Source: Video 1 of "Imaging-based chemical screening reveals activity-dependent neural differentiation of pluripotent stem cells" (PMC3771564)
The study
The authors differentiate mouse embryonic stem cells into neural cells in monolayer culture, screen small molecules for effects on this process, and follow single labelled progenitors and any descendants with and without one compound, selamectin.

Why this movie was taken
It is the vehicle control (DMSO, Day 8 to Day 11) for the clonal analysis. Cultures were transfected at low density with pCAG-GFP (Day 5 or 6; the paper gives both), so only scattered cells are labelled, then re-plated on poly-L-ornithine-laminin. Single greyscale panel; bright signal is GFP filling the labelled cell, and unlabelled neighbours are not visible. Imaged on an automated robotic microscope, one frame every 2 h, 32 frames (about 62 h if none are skipped). Imaging in the experiment ran from Day 8 to Day 14; which part this file covers is not stated. No clock or scale bar is visible in the frames supplied. The exact stem cell line used here is not stated.

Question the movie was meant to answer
How does a single labelled progenitor behave over time in the control condition, including whether and when it divides?

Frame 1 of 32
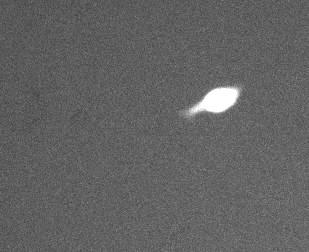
The system is a mouse embryonic stem cell-derived neural culture, in which progenitors either stay in cycle or leave it to differentiate, mainly as neurons. A cycling neural progenitor usually extends one or two processes on laminin, gripping it through integrins, then rounds up for a mitosis lasting roughly an hour, so 2 h sampling may catch only the daughters. The CAG promoter is active in most cell types, so GFP here reports shape and lineage, not fate. The plasmid is shared between daughters and would be diluted by repeated division. This vehicle-treated cell sets the baseline for how often, and when, a progenitor divides without selamectin.

At the start, one labelled cell is attached and polarised: its plump, tapered soma sends out a single short process that fades at its tip, while the opposite pole is blunt with at most a faint fringe. That shape fits an interphase progenitor, or a young neuroblast or migrating cell with a leading process; one frame cannot separate these. The cell is not rounded as in mitosis, and its strong GFP suggests robust expression and an intact membrane. The soma is saturated, so the nucleus cannot be seen, and unlabelled neighbours probably surround it.

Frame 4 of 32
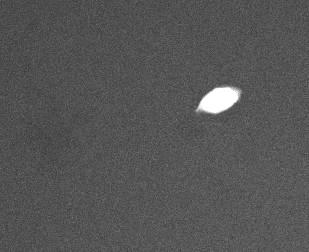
The cell is withdrawing its only clear process while its soma stays put. Over about 6 h the process first thins and dims, then shortens to a stubby cone at the soma by about 4 h, and now only a small pointed spike remains. Retraction like this probably means that integrin adhesions at the tip let go, microtubule support is lost and actomyosin pulls the cytoplasm back, although a thin remnant could be hidden below detection.

The soma did not advance along the process, so over this interval the process did not act as the leading process of a migrating cell, which weakens that earlier reading. The cell could be resetting its polarity, as unstable early neurites often do, or loosening its grip ahead of mitosis. It remains elongated, with a faint fringe at the opposite pole, so it has neither rounded up nor divided. Its compact, unfragmented, bright soma gives no sign of death.

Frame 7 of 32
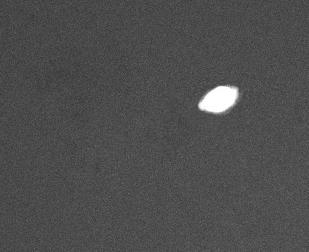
The cell finishes taking in its process and is now compact, without visible neurites. The spike persists at about 8 h with a faint tip, is gone by 10 h as the soma becomes slightly shorter and blunter, and by 12 h that pole carries only a small rounded knob. The cytoplasm has probably been drawn back by cortical actomyosin; the knob could be the last of the process base or a new protrusion starting at the same site, and one frame cannot tell.

The soma keeps its place and its oblique long axis, so some adhesion and polarity probably remain, and the cell is still not migrating. Losing processes is compatible with approaching mitosis, but the cell has not become a sphere and no second labelled cell has appeared, so about 12 h have passed without a visible division. A pause between bouts of neurite growth fits equally well. Its smooth, unfragmented outline and sustained GFP still argue against death.

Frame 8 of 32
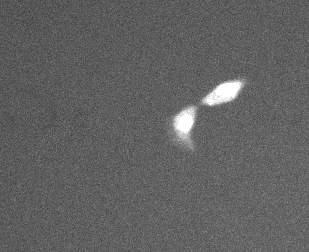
The progenitor has divided, between about 12 and 14 h: two GFP-filled cells now occupy a field that held one, and their tapered ends face each other across a narrow, faint gap. A second cell migrating in is unlikely, since none was nearby and the original cell's compact body has been replaced by two smaller ones. Rounding, spindle assembly and cytokinesis all fell between frames. The facing tips may still share a thin midbody bridge, though none is resolved.

The daughters lie roughly along the mother's long axis, as expected if cell shape oriented the spindle. Both are already elongated, and one spreads a thin, fan-like protrusion away from its sister, probably actin-driven re-adhesion to laminin.

The mother was therefore a cycling cell, not a postmitotic neuron. In HeLa cells, matrix adhesions shrink during G2, several hours before mitosis (PMC6122981). Loss of the last spike, 2-6 h before this division, fits that timing. The main process, however, had shortened to a cone at least 8 h before division, so its withdrawal may have been ordinary neurite turnover. The daughters differ in shape, but that does not establish different fates.

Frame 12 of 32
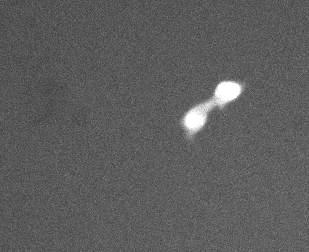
The two daughters stay together as a pair, reshaping their processes without dispersing. Over about 8 h, the daughter that spread a fan away from its sister narrows it to a short spike, so that early re-adhesion did not become a stable neurite. Meanwhile the link between the pair comes and goes: it is thin at 16 h, wider at 18 h, thinner at 20 h, and widest at 22 h, when the same daughter sends a broad, tapering process up to the other soma. Actin and microtubules probably drive these reaches, and cadherin adhesion may help hold the pair together. A retained cytokinetic bridge is possible, but a link that widens, thins and widens again favours repeated protrusions touching or overlapping the sister; GFP cannot show whether membranes separate them.

The sister's soma becomes rounder at 18 h while its poles stay tapered, lengthens again by 20 h and is rounder at 22 h, so its present shape does not by itself signal mitosis. Neither daughter has divided within 8-10 h of birth, too soon to infer cell-cycle exit. Both remain bright and unfragmented, with no sign of death.

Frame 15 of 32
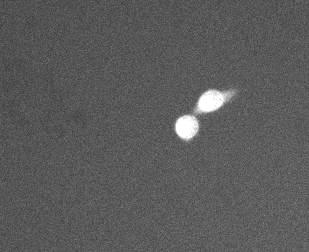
The two daughters now behave differently: one withdraws its processes and rounds up, while its sister re-extends. The daughter that had reached toward its sister pulls in that process and most of its opposite spike by 24 h, passes through an angular shape, and is smooth and nearly spherical by 28 h. Its reach was therefore another transient protrusion. Adhesion release and cortical actomyosin tension probably drive the rounding, which could precede a second mitosis about 14-16 h after birth. Being already round at 26 h is long for a typical mitosis of about an hour, so slow entry or simple loss of grip remains possible; its unfragmented body does not suggest death.

The sister, compact at 22 h, becomes spindle-shaped and tapers at both ends by 26 h. By 28 h its soma is fuller and its far pole carries a distinct tapered process. The spacing between the two somata falls by only about a tenth from 22 to 28 h, so this process was probably pushed out by a cell that stayed near its place rather than left behind by a migrating soma. Neither has divided, and the differing shapes do not establish different fates.

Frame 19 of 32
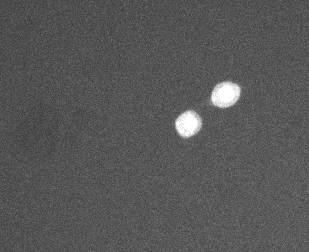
The two daughters meet briefly and then part, both losing their processes, and neither divides. At 30 h the round daughter's body shifts toward its sister by about a third of a cell diameter, apparently closing most of the gap itself, since the sister's soma and the tip of its far process keep their places. Small projections appear on the side it is leaving; they may be tails still gripping the laminin, or new protrusions, and are lost by 32 h. Its rounding at 26-28 h was therefore not followed by mitosis, and loss of grip now explains it better.

The cells touch or overlap at 30-32 h. By 34 h they are apart, and the sister's soma moves toward its far process, which shortens and is gone by 36 h. That process probably held an adhesion through which actomyosin pulled the soma away. A faint wisp left toward the round cell may be a retraction fibre.

The separation argues against lasting adhesion between the pair. Both cells are now compact and look slightly larger, compatible with growth before division, though flattening or focus could contribute. At 22-24 h after birth, both remain bright and unfragmented, with no sign of death.

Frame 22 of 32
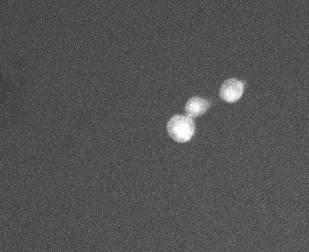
The clone enters its second round of division, and the daughters are out of step. The daughter that had approached its sister and pulled back is nearly spherical at 38 h and is replaced by two smaller cells at 40 h, so mitosis fell between these frames. That puts its cycle at roughly 24-28 h from its own birth, close to the 23-27 h reported for second-generation mouse spinal cord progenitors in culture (PMC6078350). Its process loss by 36 h fits adhesion loss in G2, and its enlargement growth before division.

The cut is slightly unequal: the outer new cell is larger and carries about a third more total GFP than its inner sister. The two are pressed together at 40 h and clearly apart by 42 h, the outer moving away while the inner stays against the undivided daughter. Faint fringes on both probably mark new protrusions. Their lower GFP brightness probably reflects less cytoplasm in the light path, since their summed GFP about equals their mother's.

The undivided daughter loses a small spike seen at 38 h and is large and round at 40-42 h. It may be nearing mitosis, but it has been round since 26 h apart from brief protrusions, so roundness is no guide. The clone now has three cells, all unfragmented.

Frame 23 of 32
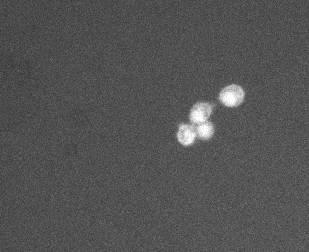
The remaining daughter has now divided, completing the clone's second round: the large round cell of 42 h is replaced at 44 h by two smaller, GFP-filled cells side by side. It had been nearly round since 26 h, with only brief protrusions at 30 and 38 h, so nothing in its shape at 42 h announced this mitosis. With birth at 12-14 h, its cycle lasted about 28-32 h, and it divided 2-6 h after its sister. Gaps of a few hours between siblings are usual in cultured mouse spinal cord progenitors (PMC6078350); variable G1 length is a likely cause, though GFP reports no cycle phase.

Both products of the founder's division were thus cycling progenitors, so that division was symmetric in the sense that neither daughter left the cycle. The fate of the four granddaughters is still open.

The new pair is still compact; one cell carries a small point that may be an early protrusion. Both lie close to their nearest cousin, which keeps its faint fringe toward its own sister. The outer cousin has lost its small projection. All four are bright and unfragmented, with no sign of death.

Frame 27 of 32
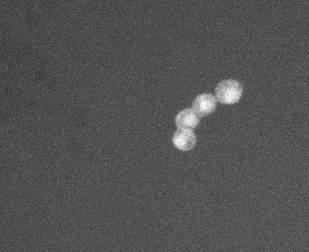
The four granddaughters shuffle from a cluster into a short chain, without dividing or growing lasting neurites. The inner member of the older pair extends its fringe into a tapered tip toward its sister by 46 h. Its soma then moves that way and rounds as the tip disappears, leaving the two apparently touching at 52 h. Probably the tip gripped the laminin or the sister and actomyosin pulled the soma after it, though a push from unseen neighbours is possible.

The younger pair stays in contact while swinging around, separates from the cousin at 48 h and rejoins it by 50 h. Such quick parting and rejoining suggests weak, renewable contacts, perhaps cadherin-based, although GFP cannot distinguish adhesion from overlap.

The outer cell remains larger than its sister. It still holds about a third more GFP, as it did just after birth, so the difference most likely goes back to an unequal split of cytoplasm at division rather than to later growth or flattening. The younger pair holds nearly equal amounts. At about 12-14 h and 8-10 h after birth, the two pairs are too young for the lack of division to indicate cell-cycle exit, and roundness alone does not signal mitosis here. All four remain unfragmented, with no sign of death.

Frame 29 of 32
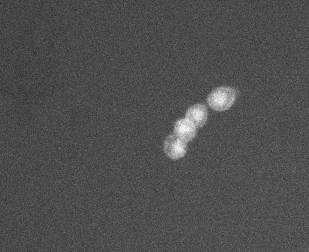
The four granddaughters stay joined in a row and rearrange it, without dividing. The inner member of the younger pair pushes out a small, faint protrusion on its free side at 54 h and loses it by 56 h without its soma following, so this was probably actin-driven probing that failed to grip. Its sister swings around it, straightening the bent chain, while the older-pair cousin packs closer to it. Weak, renewable adhesions would allow this pivoting, though unseen neighbours could also push the cells.

The outer cell lengthens slightly by 56 h, with a faint fringe on its free side, and a thin gap now separates it from its sister. This suggests it is beginning to re-spread rather than rounding for mitosis.

The two pairs are about 16–18 h and 12–14 h old. Their mothers took about 24–32 h to divide, so the absence of division is still expected and says nothing about cell-cycle exit. All four remain unfragmented, and none has a lasting neurite.

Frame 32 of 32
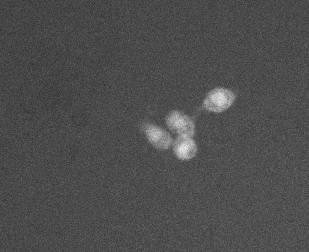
The four granddaughters loosen their row and begin to spread again, and the movie ends before any of them divides. At 58 h the inner older cell slips alongside its nearest cousin, folding the row into a cluster of three beside the outer cell; by 60 h the row has straightened again. A short point appears on the younger pair's free side at 60 h, and by 62 h one cell there is elongated, with a faint, tapered front and a gap along most of its flank. It is probably the end cell, gripping laminin and pulling away, but overlap at 60 h makes its identity uncertain.

The outer cell becomes spindle-shaped, and its sister broadens and lengthens by 62 h. A faint strand stretches between them as they part, their spacing growing by about half. This is probably a thin process or retraction fibre, since a cytokinetic bridge is unlikely after earlier separation.

At about 22-24 h and 18-20 h old, the pairs are still younger than their mothers were at division, so their cycling status stays open. In this control clone, one progenitor made four cells through two rounds in about 62 h, with no visible death or lasting neurite.

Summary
Neural progenitors derived from mouse embryonic stem cells grip laminin with short, unstable processes, withdraw them before mitosis but also at other times, and re-spread afterwards. The GFP-labelled founder starts with one short process, retracts it over about 10 h without migrating, and divides between 12 and 14 h. Its daughters extend and retract processes, briefly meet at 30–32 h and separate. Both are compact and process-free by 36 h. One divides between 38 and 40 h and the other between 42 and 44 h, giving cycles of about 24–28 h and 28–32 h.

The four granddaughters repeatedly make and break contact, probably through weak adhesions, though unseen neighbours may also push them. From about 56 h some re-spread, and by 62 h three are elongated, a faint strand joining the outer cell to its sister. None has divided again or grown a lasting neurite, and no cell visibly dies. Actomyosin and integrins probably drive the shape changes, but GFP shows only cell shape, relative cytoplasm and lineage.

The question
The movie answers this clearly for one clone over about 62 h, to within the 2 h sampling. The founder divides between frames 7 and 8. Its daughters divide between frames 20 and 21 and between frames 22 and 23, so one cell becomes two, then three, then four. Both daughters were therefore still cycling.

The movie answers only partly what the progeny become. The granddaughters are 18–24 h old at frame 32, younger than their mothers were at division, and no fate marker is present. One clone cannot represent the control population, and on its own it says nothing about selamectin's effect.

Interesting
1. One daughter rounds at 26–28 h and stays nearly round, apart from brief protrusions, until it divides at 42–44 h. This probably reflects weak adhesion, so rounding alone would misdate or miscount mitoses. I am confident of the sequence, less so of the cause. Imaging H2B and a paxillin reporter every 5–10 min would test it.

2. Sister cycles differ by 2–6 h. Gaps of a few hours are usual between siblings in cultured spinal cord progenitors (PMC6078350), so variable G1 length may suffice, but an early difference in commitment is possible. The order is certain, but one pair cannot show a pattern. FUCCI imaging of many sister pairs, followed by Sox2 and Tuj1 staining, would test both ideas.

3. The first second-round division is unequal: the outer cell receives about a third more GFP than its sister and stays larger, while the other division is nearly equal. Each granddaughter is dimmer than the founder mainly because four cells share the GFP and spread it thinner; the clone's total falls by only about a tenth from 44 to 62 h, so silencing or bleaching need not be large. I am confident of the unequal share, not of its meaning. Measuring sister volumes with an integrated reporter in many clones, then their cycle lengths and fates, would show whether it matters.

